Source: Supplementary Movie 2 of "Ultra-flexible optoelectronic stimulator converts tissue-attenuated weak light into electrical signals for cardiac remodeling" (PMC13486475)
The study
The authors build a thin, flexible optoelectronic device based on (Bi,Sb)2Se3 that turns near-infrared light into voltage, and test it as a wireless stimulator on cultured heart cells and in rat and pig hearts.

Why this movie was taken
It belongs to the in vitro tests in which electric field strength and stimulation frequency are varied separately. Primary cardiomyocytes from 1-day-old Sprague-Dawley rats were grown for 7 days on an interdigitated array of parallel gold fingers (100 µm wide, 300 µm apart), wired to light-powered modules; pulsed light sets the electrical pulse rate. Cells are loaded with the dye Fluo-4 AM (green, brighter when intracellular calcium rises) and filmed by fluorescence microscopy. The field strengths are 0, 15, 32 and 48 V/cm; a printed label gives the value (0 in the first frame, 48 in the last), so they appear to be shown one after another. Whether the same cells are shown throughout is not stated. Pulse rate, frame interval and scale for this movie are not given; there is no clock or scale bar in the first and last frames.

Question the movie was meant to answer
Does calcium activity in the cardiomyocytes differ between electric field strengths, and if so in what way?

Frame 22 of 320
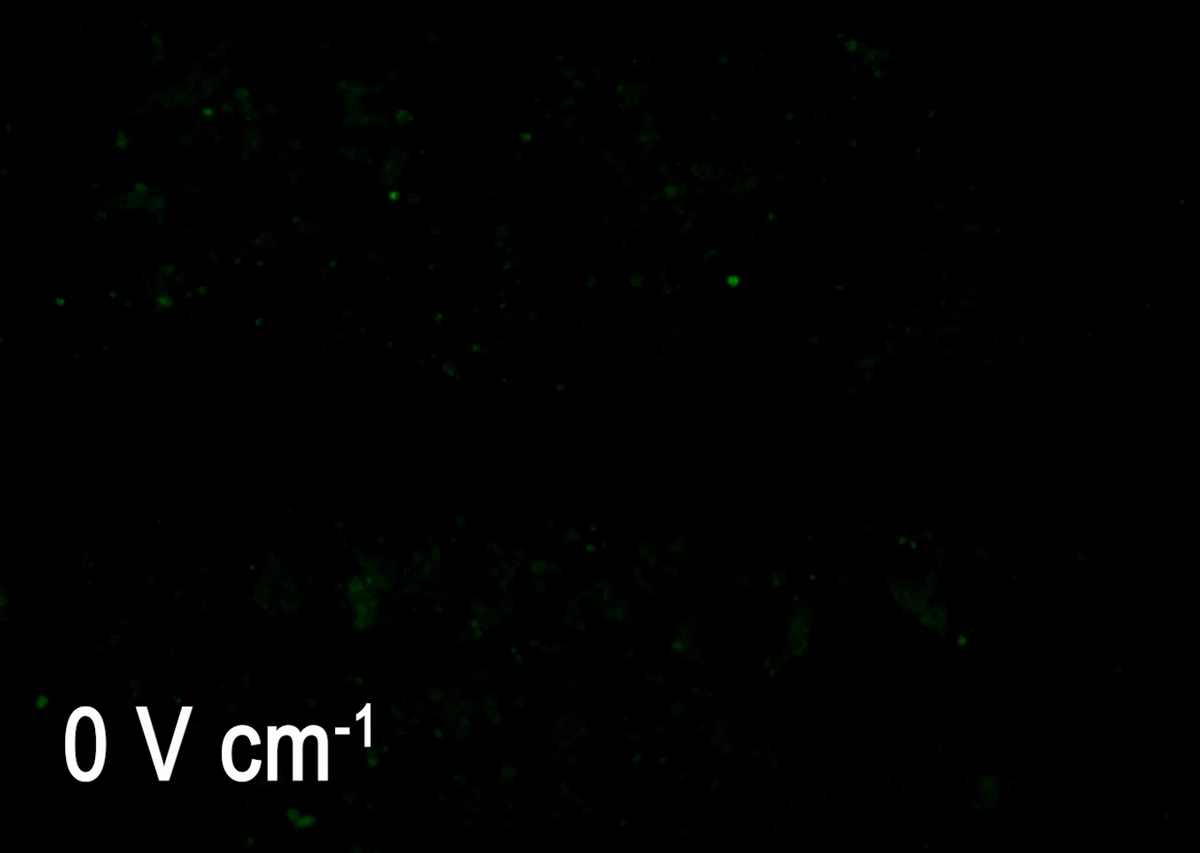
Neonatal rat cardiomyocytes, a week in culture, sit here between gold electrode fingers. In such cells a depolarisation opens voltage-gated L-type calcium channels, and the entering calcium triggers ryanodine receptors to release more from the sarcoplasmic reticulum. The resulting transient drives contraction, then SERCA pumps and the sodium-calcium exchanger clear it. Gap junctions can pass excitation between neighbours, and neonatal cultures often beat spontaneously. Fluo-4 reports the transient as a rise in brightness. An external field depolarises one end of each cell and hyperpolarises the other, so only a strong enough pulse should bring the membrane to threshold; the experiment asks how calcium activity depends on that strength.

At 0 V/cm, most cells are probably near resting calcium: Fluo-4 is faint across patchy clusters, and no group of cells is brightly lit together. One frame cannot separate a quiet culture from one caught between spontaneous beats. The few compact, brighter spots may be rounded, damaged cells with high calcium or concentrated dye, rather than firing myocytes. The cells lie in two bands separated by a dark strip, which probably marks a gold finger that blocks the view or carries few cells. Uneven dye loading and cell density could also contribute to the patchiness.

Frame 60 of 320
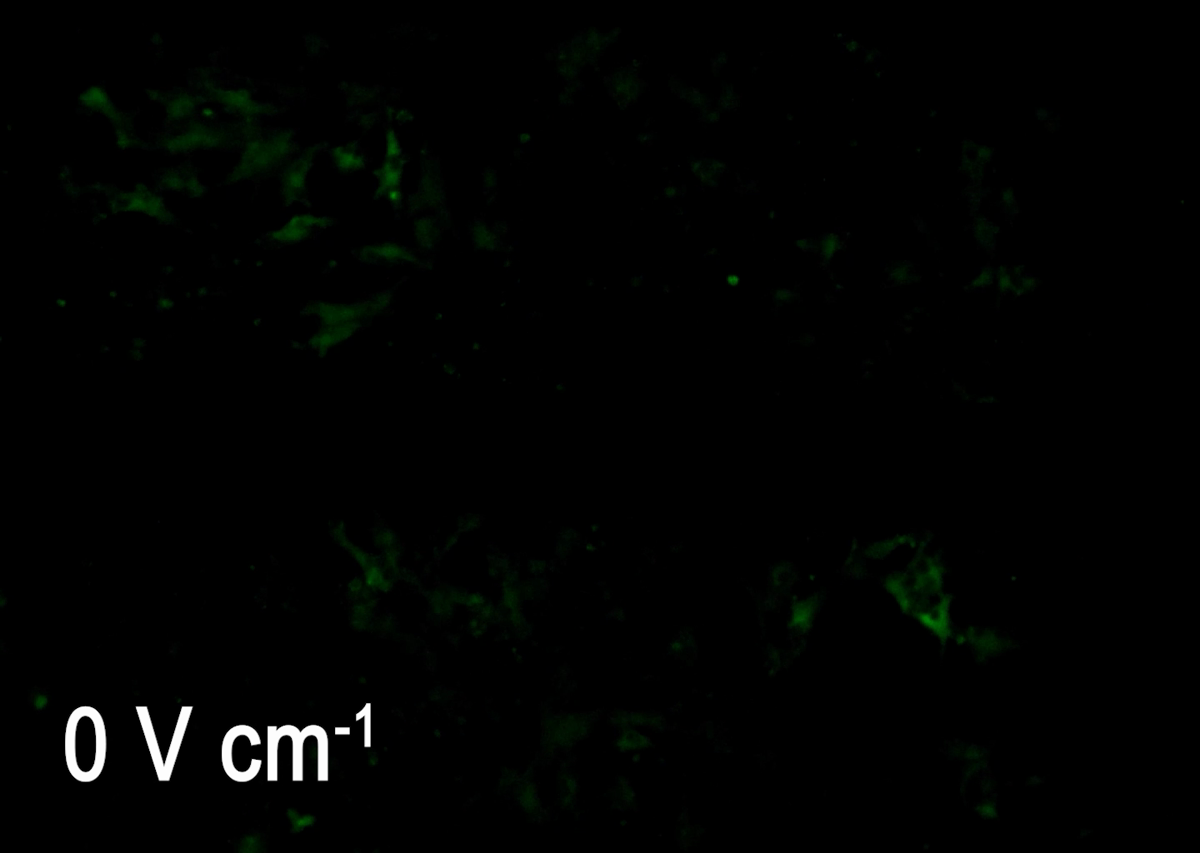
With the label still at 0 V/cm, the cardiomyocytes beat on their own at a steady pace. Fluo-4 lights whole spread, elongated cells in clusters on both sides of the dark strip three times, at frames 30, 44 and 59–60, each time falling most of the way back within two or three frames. This settles the earlier question: the culture was between beats rather than silent. The beats come about 15 frames apart. Between them the resting signal drifts down, and the compact bright spots fade with it without flashing, so dye bleaching probably contributes.

Rises this abrupt fit calcium-triggered release from the sarcoplasmic reticulum, probably started by pacemaker-like cells, since neonatal myocytes often depolarise on their own. Near-simultaneous firing of separate clusters suggests electrical coupling, perhaps through cells hidden in the strip. At 59–60 one spread cell is already fading while most of its neighbours are still rising, but no wave direction is resolved. The compact spots are probably not firing myocytes. Any effect of the field must be judged against this regular spontaneous rhythm.

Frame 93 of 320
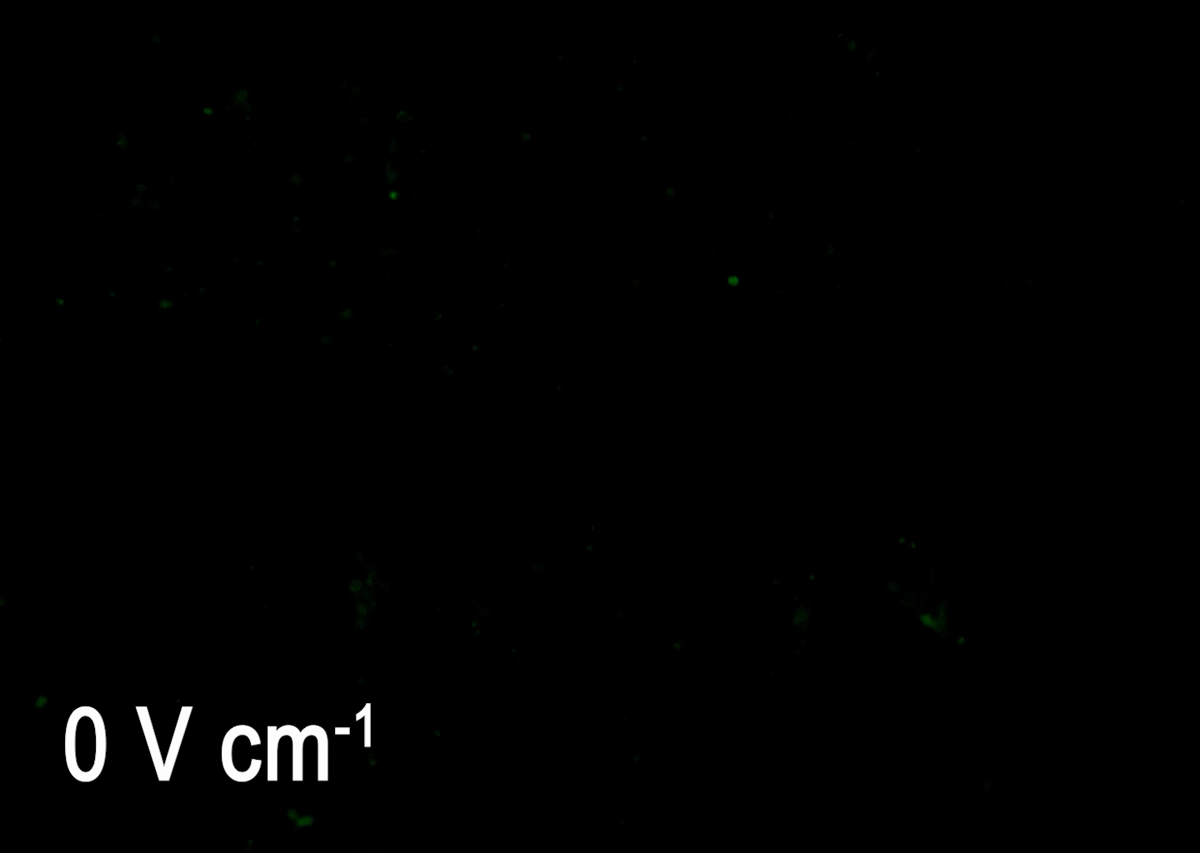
The cardiomyocytes relax from the spontaneous transient and then beat twice more, at frames 75 and 91, with no field applied. Each time the same clusters light up on both sides of the dark strip and return almost to rest within two to three frames. The compact bright spots show no matching drop, which rules out a loss of illumination or focus. They dim only slowly across the interval, so bleaching lowers the baseline but does not make the transients. The likely cause of each fall is SERCA refilling the sarcoplasmic reticulum, helped by sodium-calcium exchange.

The gaps of about 16 frames match the earlier ones, so the 0 V/cm baseline is a regular spontaneous rhythm, probably led by a pacemaker-like group. The faint signal at 77 and 93 is the tail of these beats. Within some spread cells this residue is confined to rounded patches, possibly nuclei, where calcium falls more slowly than in the cytosol of paced neonatal myocytes (PMC4405540).

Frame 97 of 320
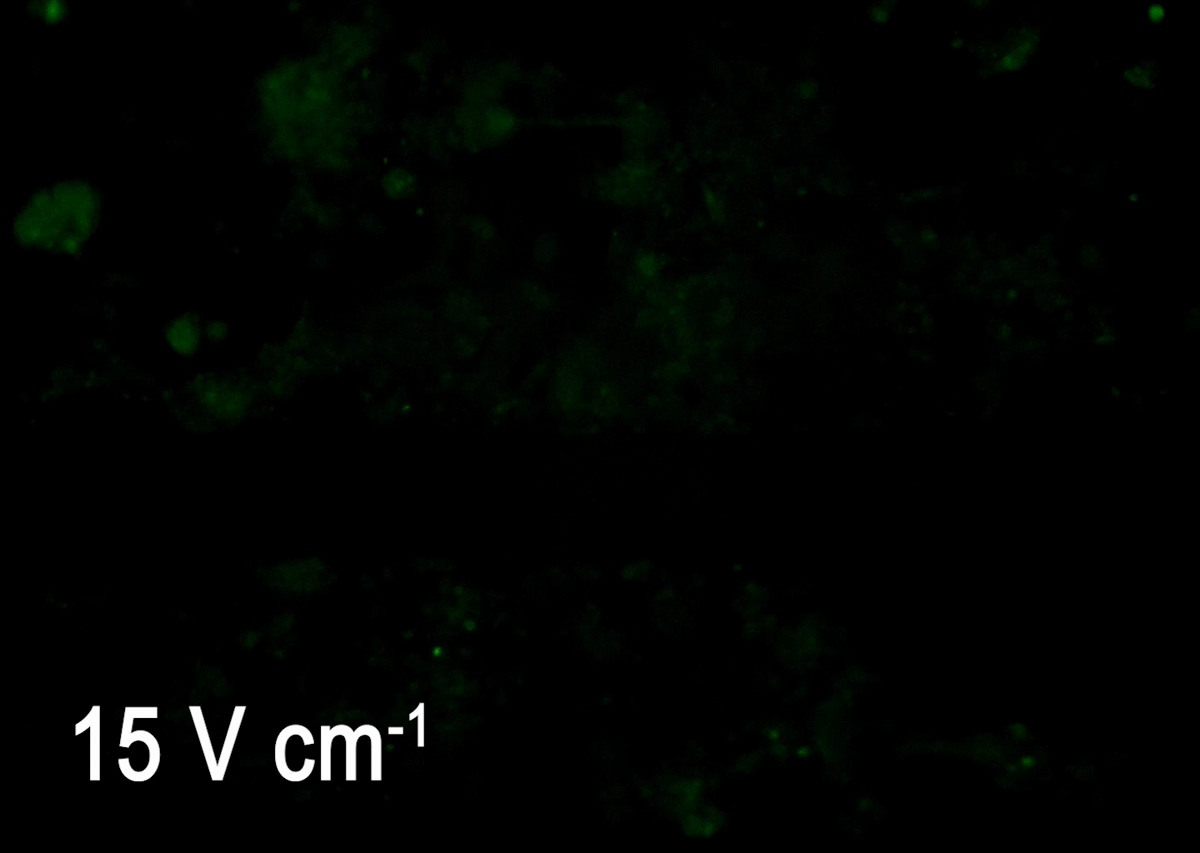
At 0 V/cm the cardiomyocytes finish clearing calcium, with the residual Fluo-4 in the firing cells fading further by frame 96. The 15 V/cm condition then opens on what appears to be a different set of cells: none of the earlier clusters or compact bright spots is in place, and a large rounded aggregate and broad, diffuse sheets appear within one frame. The brighter signal is therefore not evidence of a response to the field. Thicker aggregates, dye loading or a transient already under way could each explain it.

These cells also lie on both sides of a dark strip, consistent with a gold finger. In a cell about 50 µm long and aligned with the field, 15 V/cm would shift the membrane at each end by very roughly 40 mV, possibly enough to reach threshold in well-oriented cells. Whether this field paces them must be judged from the rhythm and recruitment of transients within this group, not from brightness against the 0 V/cm cells.

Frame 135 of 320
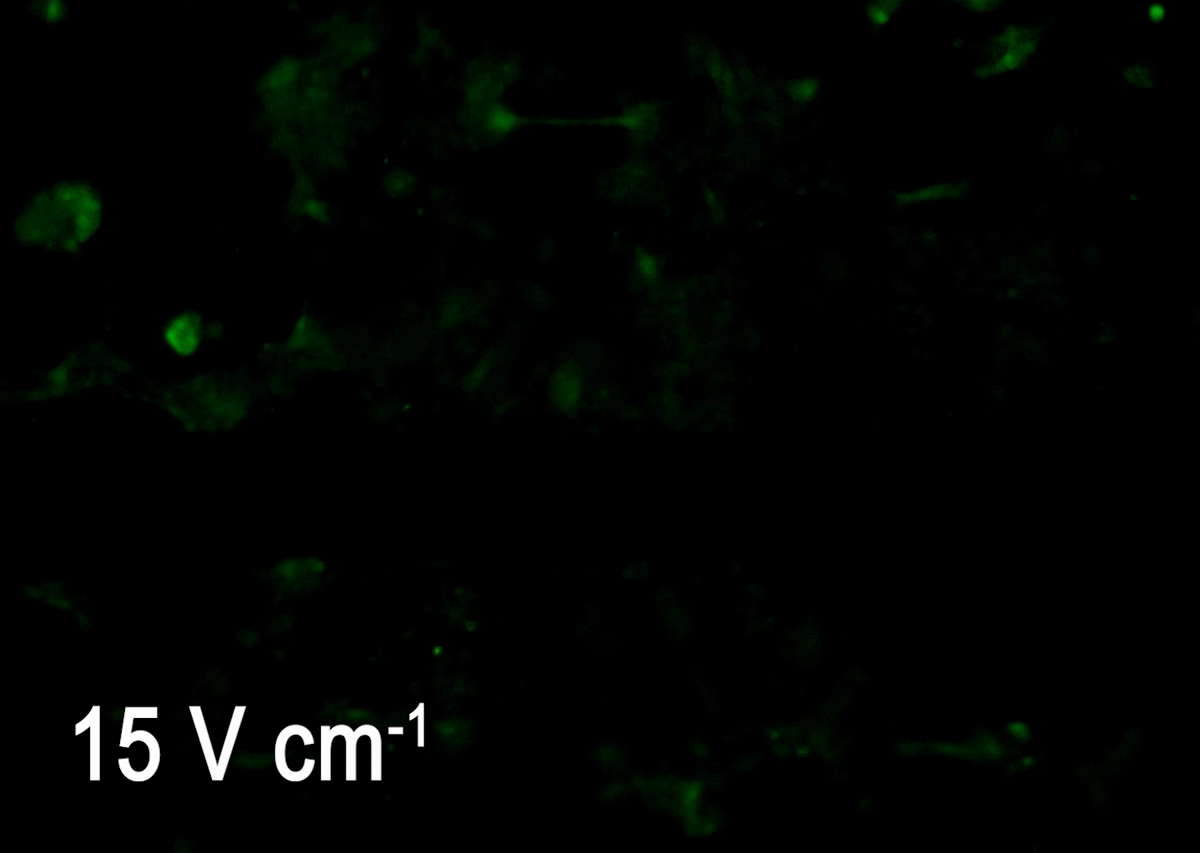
The cardiomyocytes in this field beat together and regularly at 15 V/cm. Fluo-4 is near rest until frame 99, then spread cells on both sides of the dark strip light up together at 100–101, 108, 115–116, 124 and 133, about 8 frames apart. Each transient has the normal shape, rising within one or two frames and losing half its height in about one and a half. The partial signal at 135 is the declining phase of the beat at 133. The rhythm is nearly twice as fast per frame as at 0 V/cm, but in different cells.

The paired cells joined by a thin process brighten together along its length, which fits electrical coupling but does not prove it. Two cells at the far corner beyond the strip lead at 115, when most others are only part-way up, so spread from that side is possible. Elongated cells along the strip edge also fire; lying across the expected field, they should polarise weakly, so neighbours may recruit them. Some rounded bodies clearly cycle too, though the largest aggregate changes little. Without pulse timing, field pacing and spontaneous beating remain indistinguishable.

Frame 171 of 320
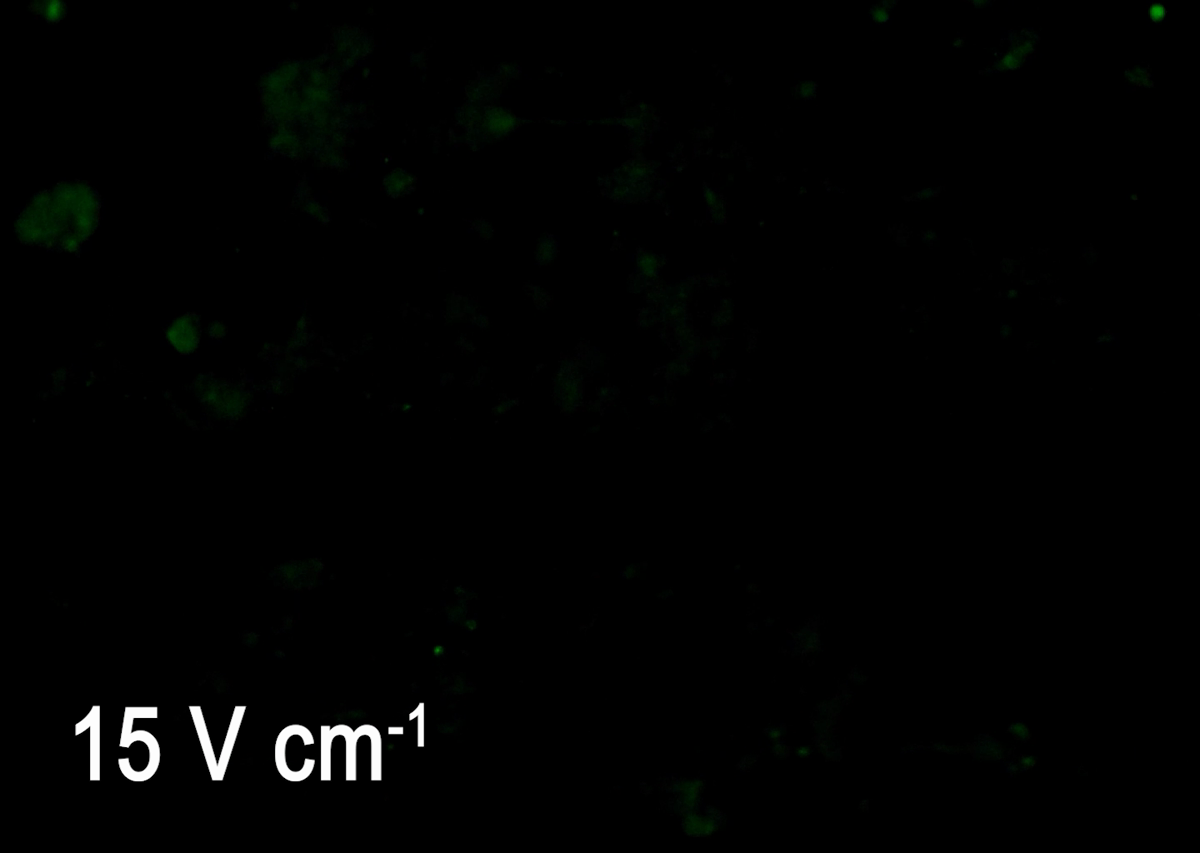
The cardiomyocytes fire four more shared calcium transients at 15 V/cm, at frames 142–143, 150, 159 and 167. Each lights nearly every spread cell on both sides of the strip, including the pair joined by the thin process, and clears before the next, so 171 catches the end of a decay. The spacing stays close to 8 frames, so the whole run is one regular rhythm.

Calcium removal keeps pace with release, with no sign of overload: the dim level between beats drifts down slightly rather than up, as it does in compact spots that do not cycle, which suggests bleaching. Residual signal in small patches within some spread cells is consistent with slower nuclear clearance. Several cells end abruptly along the same strip edge, supporting a gold finger that hides cells, some of which could link the two sides electrically.

The cells at the far corner beyond the strip are already bright at 158 and 166, a frame before the rest. A repeated leader fits spread from a preferred site, such as a pacemaker of the culture's own or cells the field captures first. A uniform pulse capturing every cell at once would not by itself give this order.

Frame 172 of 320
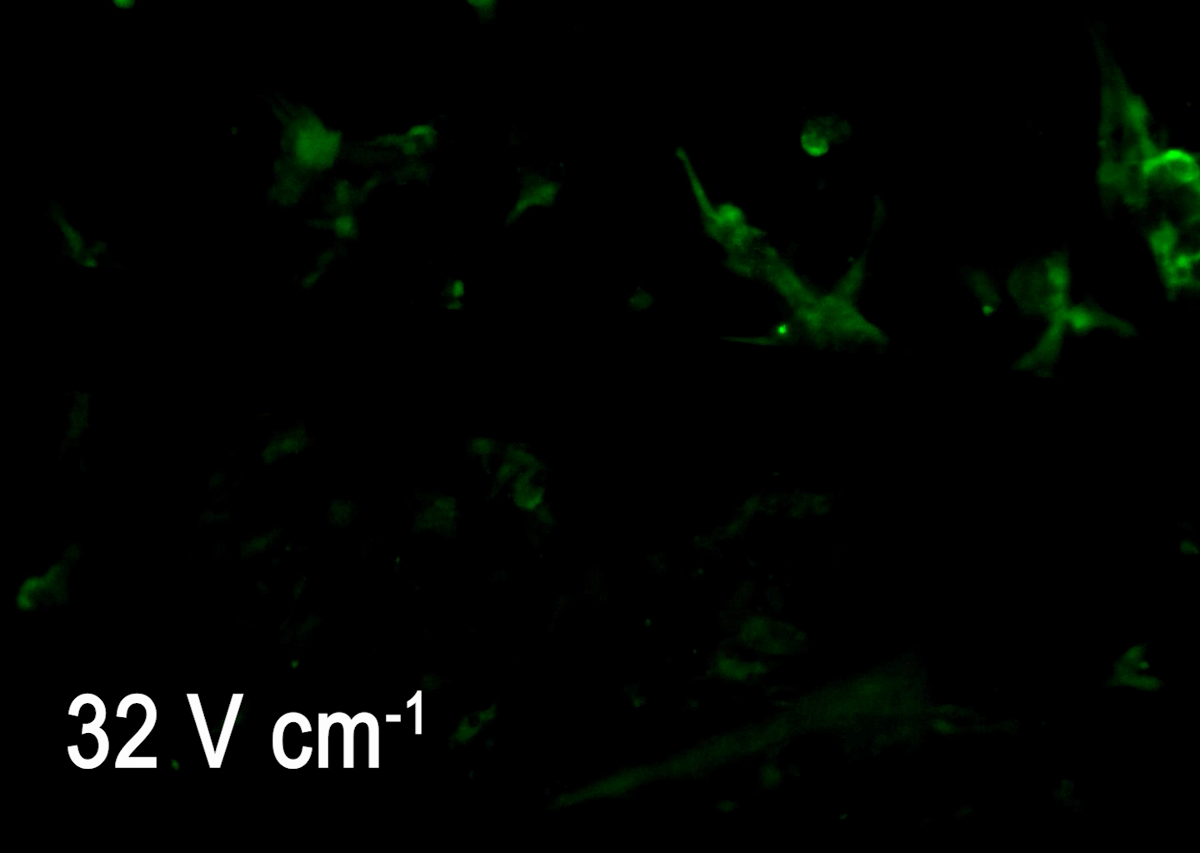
At 32 V/cm the record moves to what appears to be another group of cells: the large aggregate and paired cells are gone, replaced within one frame by branched cells and a dense cluster. Their brighter Fluo-4 signal therefore cannot be read as a response to the stronger field. They could be part-way through a transient, or simply thicker or more heavily loaded with dye.

Doubling the field should roughly double membrane polarisation, to about 80 mV at each end of a 50 µm cell aligned with it. Cells lying at an angle or across the field then become more likely to reach threshold directly, depending on pulse duration. The lit cells here form scattered islands on both sides of another dark strip. If these islands fire together, a shared pulse becomes more plausible, although dim cells could still connect them. Some branched cells may be fibroblasts, so only repeated transients would identify active myocytes.

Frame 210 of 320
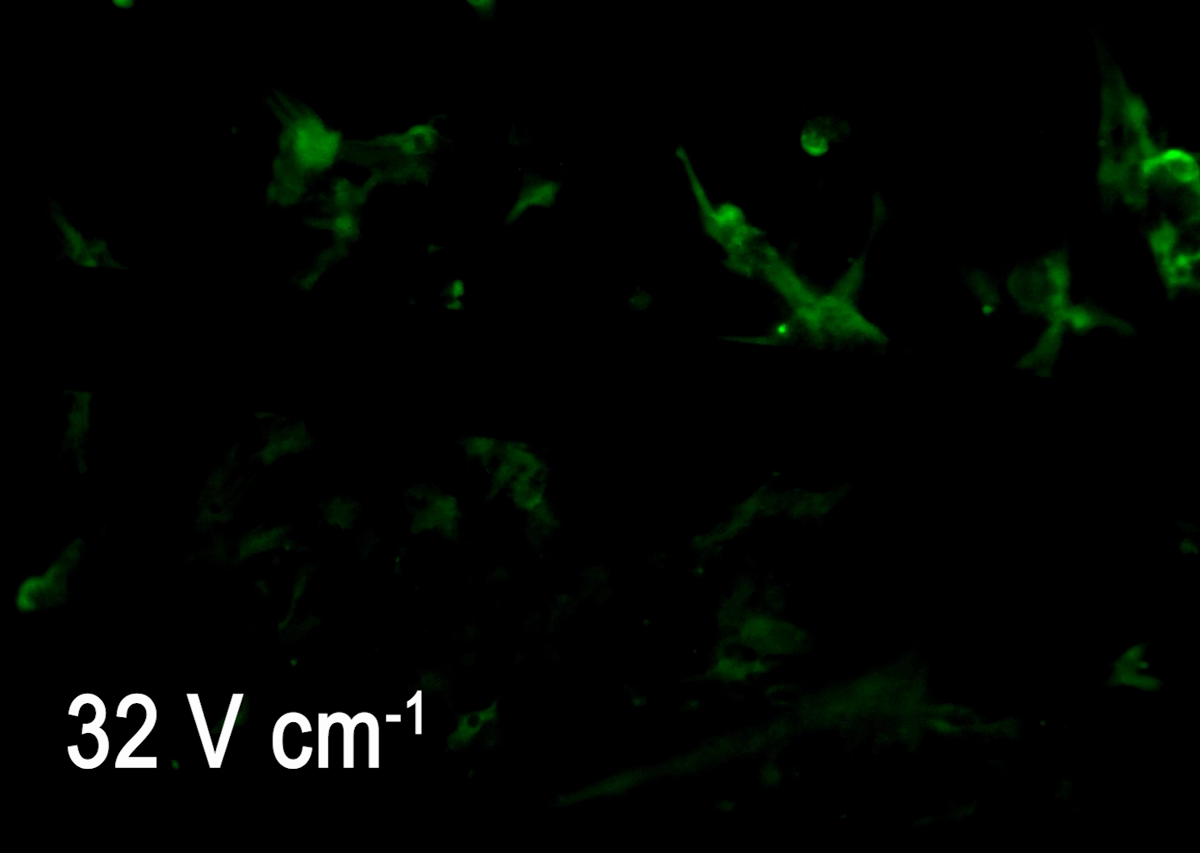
The cardiomyocytes at 32 V/cm finish one calcium transient and then fire seven more together, at frames 176, 182, 187, 193, 198–199, 204 and 209–210. The brightness at 172 was therefore, in these cells, largely the declining phase of a transient. Each time the long branched cell and the scattered islands on both sides of the dark strip light up within a frame or two and return most of the way to rest before the next beat. The spacing is very regular, about 5.6 frames, shorter than in the 15 V/cm group.

The abrupt rise and slower fall fit rapid sarcoplasmic reticulum release followed by pumping. Half the signal clears in about one frame, no slower than at 15 V/cm, so removal copes with the faster rhythm. Co-firing islands with dark gaps between them fit a shared pulse, but dim cells at the lower side brighten too and could link some.

The three-armed cell, with the cell lying against it, also cycles with every beat and lights a frame ahead of the others at 181, 192 and 203, so it may lie near a starting site. The dense cluster changes only slightly. A steady rhythm fits pacing, but a fast intrinsic pacemaker would look the same.

